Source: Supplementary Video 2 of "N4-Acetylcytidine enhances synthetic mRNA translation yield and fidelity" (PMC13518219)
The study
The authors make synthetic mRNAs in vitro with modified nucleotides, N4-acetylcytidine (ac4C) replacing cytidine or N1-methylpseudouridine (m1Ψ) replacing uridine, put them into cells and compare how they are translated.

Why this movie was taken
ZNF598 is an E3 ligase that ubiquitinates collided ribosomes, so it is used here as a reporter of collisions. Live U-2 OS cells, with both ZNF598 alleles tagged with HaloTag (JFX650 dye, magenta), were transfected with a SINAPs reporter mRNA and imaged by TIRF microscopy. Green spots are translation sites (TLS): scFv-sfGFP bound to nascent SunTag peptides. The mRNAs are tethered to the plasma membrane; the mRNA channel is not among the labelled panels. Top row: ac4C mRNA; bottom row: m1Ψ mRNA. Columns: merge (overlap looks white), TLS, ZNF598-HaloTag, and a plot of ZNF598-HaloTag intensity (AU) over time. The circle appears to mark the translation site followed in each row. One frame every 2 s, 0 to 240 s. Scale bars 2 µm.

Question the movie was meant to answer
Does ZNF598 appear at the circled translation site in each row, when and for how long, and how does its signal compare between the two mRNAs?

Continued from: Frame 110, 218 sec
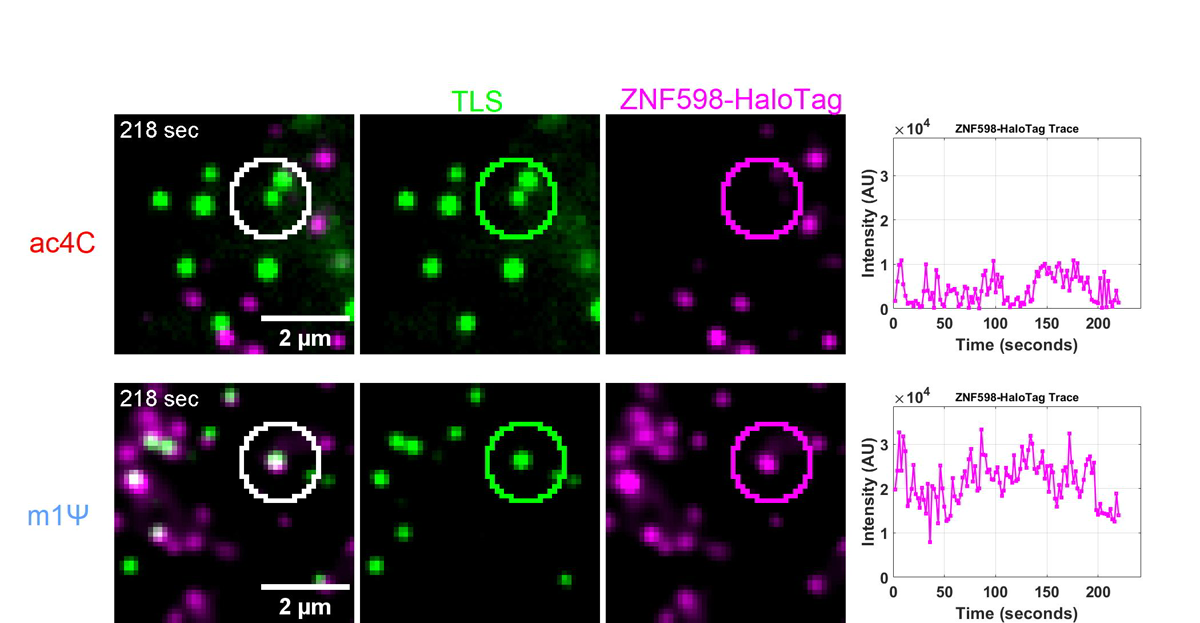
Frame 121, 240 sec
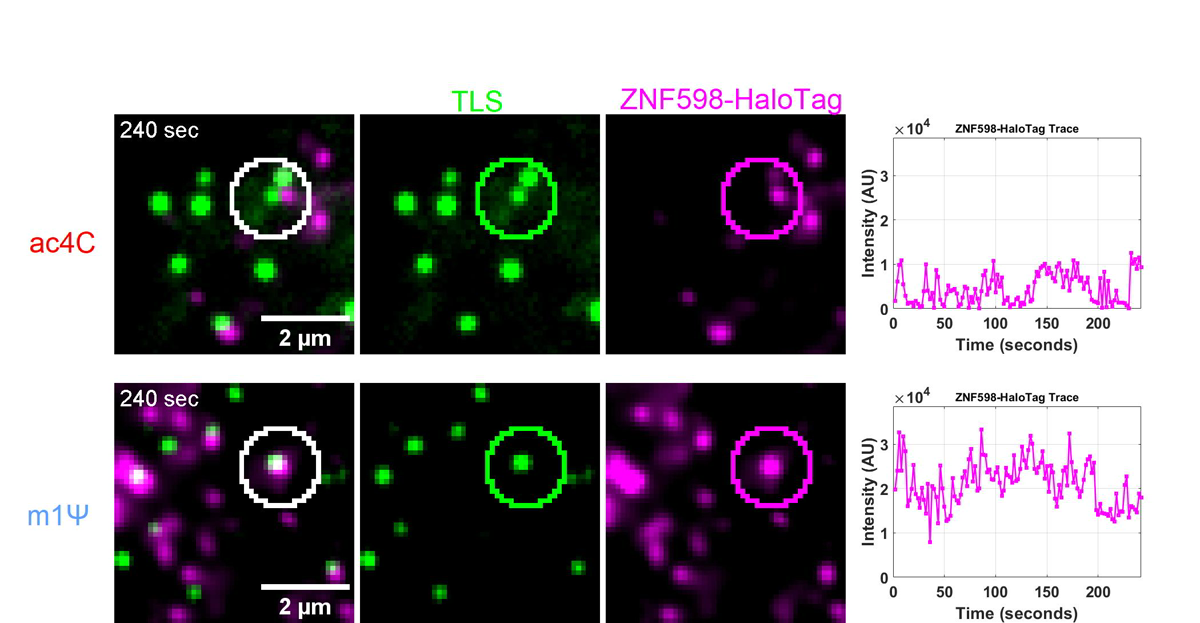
A ZNF598 spot comes to rest beside the followed ac4C polysome, but its contact is doubtful, while the m1Ψ polysome keeps ZNF598 to the end. The ac4C reading stays near baseline through 228 s, jumps to about 1.25 × 10⁴ AU at 230 s, the highest yet, and holds near 1.0 through 240 s. The spot, faint at 228 s, lies about a third of a micrometre from the followed nascent peptide and about as far from the adjacent ac4C site, on neither of them. It may be on a third mRNA, though an offset part of either polysome is possible, so I would not count this as secure collision binding.

On m1Ψ, ZNF598 fluctuates around 1.4–1.6, touches 2.3 at 226 s and ends near 1.8, with the nascent peptide steady over this stretch. The lower load since 196 s has recovered only partly.

Over 240 s, ZNF598 visited the followed ac4C polysome intermittently but stayed on the m1Ψ one throughout, usually at higher signal. This suggests more persistent collisions on m1Ψ. Neighbours mostly agree, since m1Ψ sites carry ZNF598 far more often than ac4C sites, but they vary in both cells, and one other ac4C mRNA held ZNF598 for nearly a minute.

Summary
Ribosomes translating each tethered mRNA expose SunTag peptides that bind scFv-sfGFP, marking the polysome. From other work, ZNF598 recognises collided ribosomes (PMC6224477), so its lasting presence suggests collisions. In the same kind of assay, about 10% of normal translating mRNAs and 80% of poly(A)-stalling ones met ZNF598 at least once in 5 min (PMC12436648).

The m1Ψ polysome carried ZNF598 from 0 to 240 s, and the two moved together. The signal fluctuated from about 0.8 to 3.3 × 10⁴ AU, dipping at 34 and 42 s and recovering within 2 s, then fell to about 1.4 at 196–198 s and only partly recovered. The nascent peptide did not follow these swings, although it dimmed slowly by at least a third over the movie. ZNF598 copies probably exchanged on persistent or recurring collisions.

The followed ac4C polysome started without ZNF598 and gained it intermittently: about 2–10, 28–36 and 40–42 s, weakly at 50–60, 68–70, 78 and 84 s, then in longer bouts at 86–104 and 136–190 s, with single-frame contacts at 200 and 204 s. Peaks stayed near 1 × 10⁴ AU. It kept translating between visits, probably with few collided ribosomes. The final rise, from 230 s, came from a spot lying between it and an adjacent site. Another ac4C site, bare for two minutes, held ZNF598 without a break from about 154 to 208 s.

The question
The movie answers this clearly for these two sites but only partly for the two mRNA types. ZNF598 appears at both. On m1Ψ it is present in every frame (0, 46, 140, 192, 240 s), mostly at 1.4–3 × 10⁴ AU. On ac4C it comes and goes: absent at 0 s, nearly absent at 46 s, bound at 140 s, near baseline at 192 s (polysome hidden, then visible again at 194 s), and doubtfully bound at 240 s. The m1Ψ signal averages about 2.1 against 0.4 × 10⁴ AU, and about threefold higher even during the longest ac4C bout. Neighbours point the same way: clear ZNF598 lies on about 60% of m1Ψ site observations and 6% of ac4C ones, where chance overlap in these crowded fields would give roughly a third and a sixth. This fits fewer or shorter collisions on ac4C, but there is one field each, ribosome numbers are unknown, ZNF598 is denser around the m1Ψ sites, and one ac4C neighbour kept ZNF598 for nearly a minute.

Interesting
First, ac4C visits lasting seconds or nearly a minute peaked at similar levels, and the ZNF598-holding ac4C neighbour was about as bright. Perhaps one or two collisions occur at a time and differ only in how fast they clear, or a few individual mRNAs are damaged, as proposed for normal mRNAs (PMC12436648). Confidence is low to moderate; calibrating against single HaloTag molecules and measuring dwell times on many mRNAs, with collision-binding-deficient ZNF598, would test it.

Second, ZNF598 on m1Ψ dipped and recovered with nearly steady nascent peptide, which favours exchange or movement over bleaching. The fall by nearly half at 196–198 s is harder to assign: ZNF598 elsewhere in that field weakened over the same seconds and the nascent peptide dimmed slightly just after, so partial collision clearance is only a guess beside a change in focus or local ZNF598. Two-colour sparse HaloTag labelling, bleaching controls and simultaneous mRNA imaging could separate these.

Third, a broad ZNF598 accumulation appeared beside m1Ψ neighbours at 88 s, thinned around 196–212 s and was large again at 240 s. It could be a cluster of collided mRNAs or a ZNF598-rich body. Confidence in its persistence is moderate, in its identity low; mRNA, ribosome and stress-granule or P-body markers, plus untransfected cells, would help.

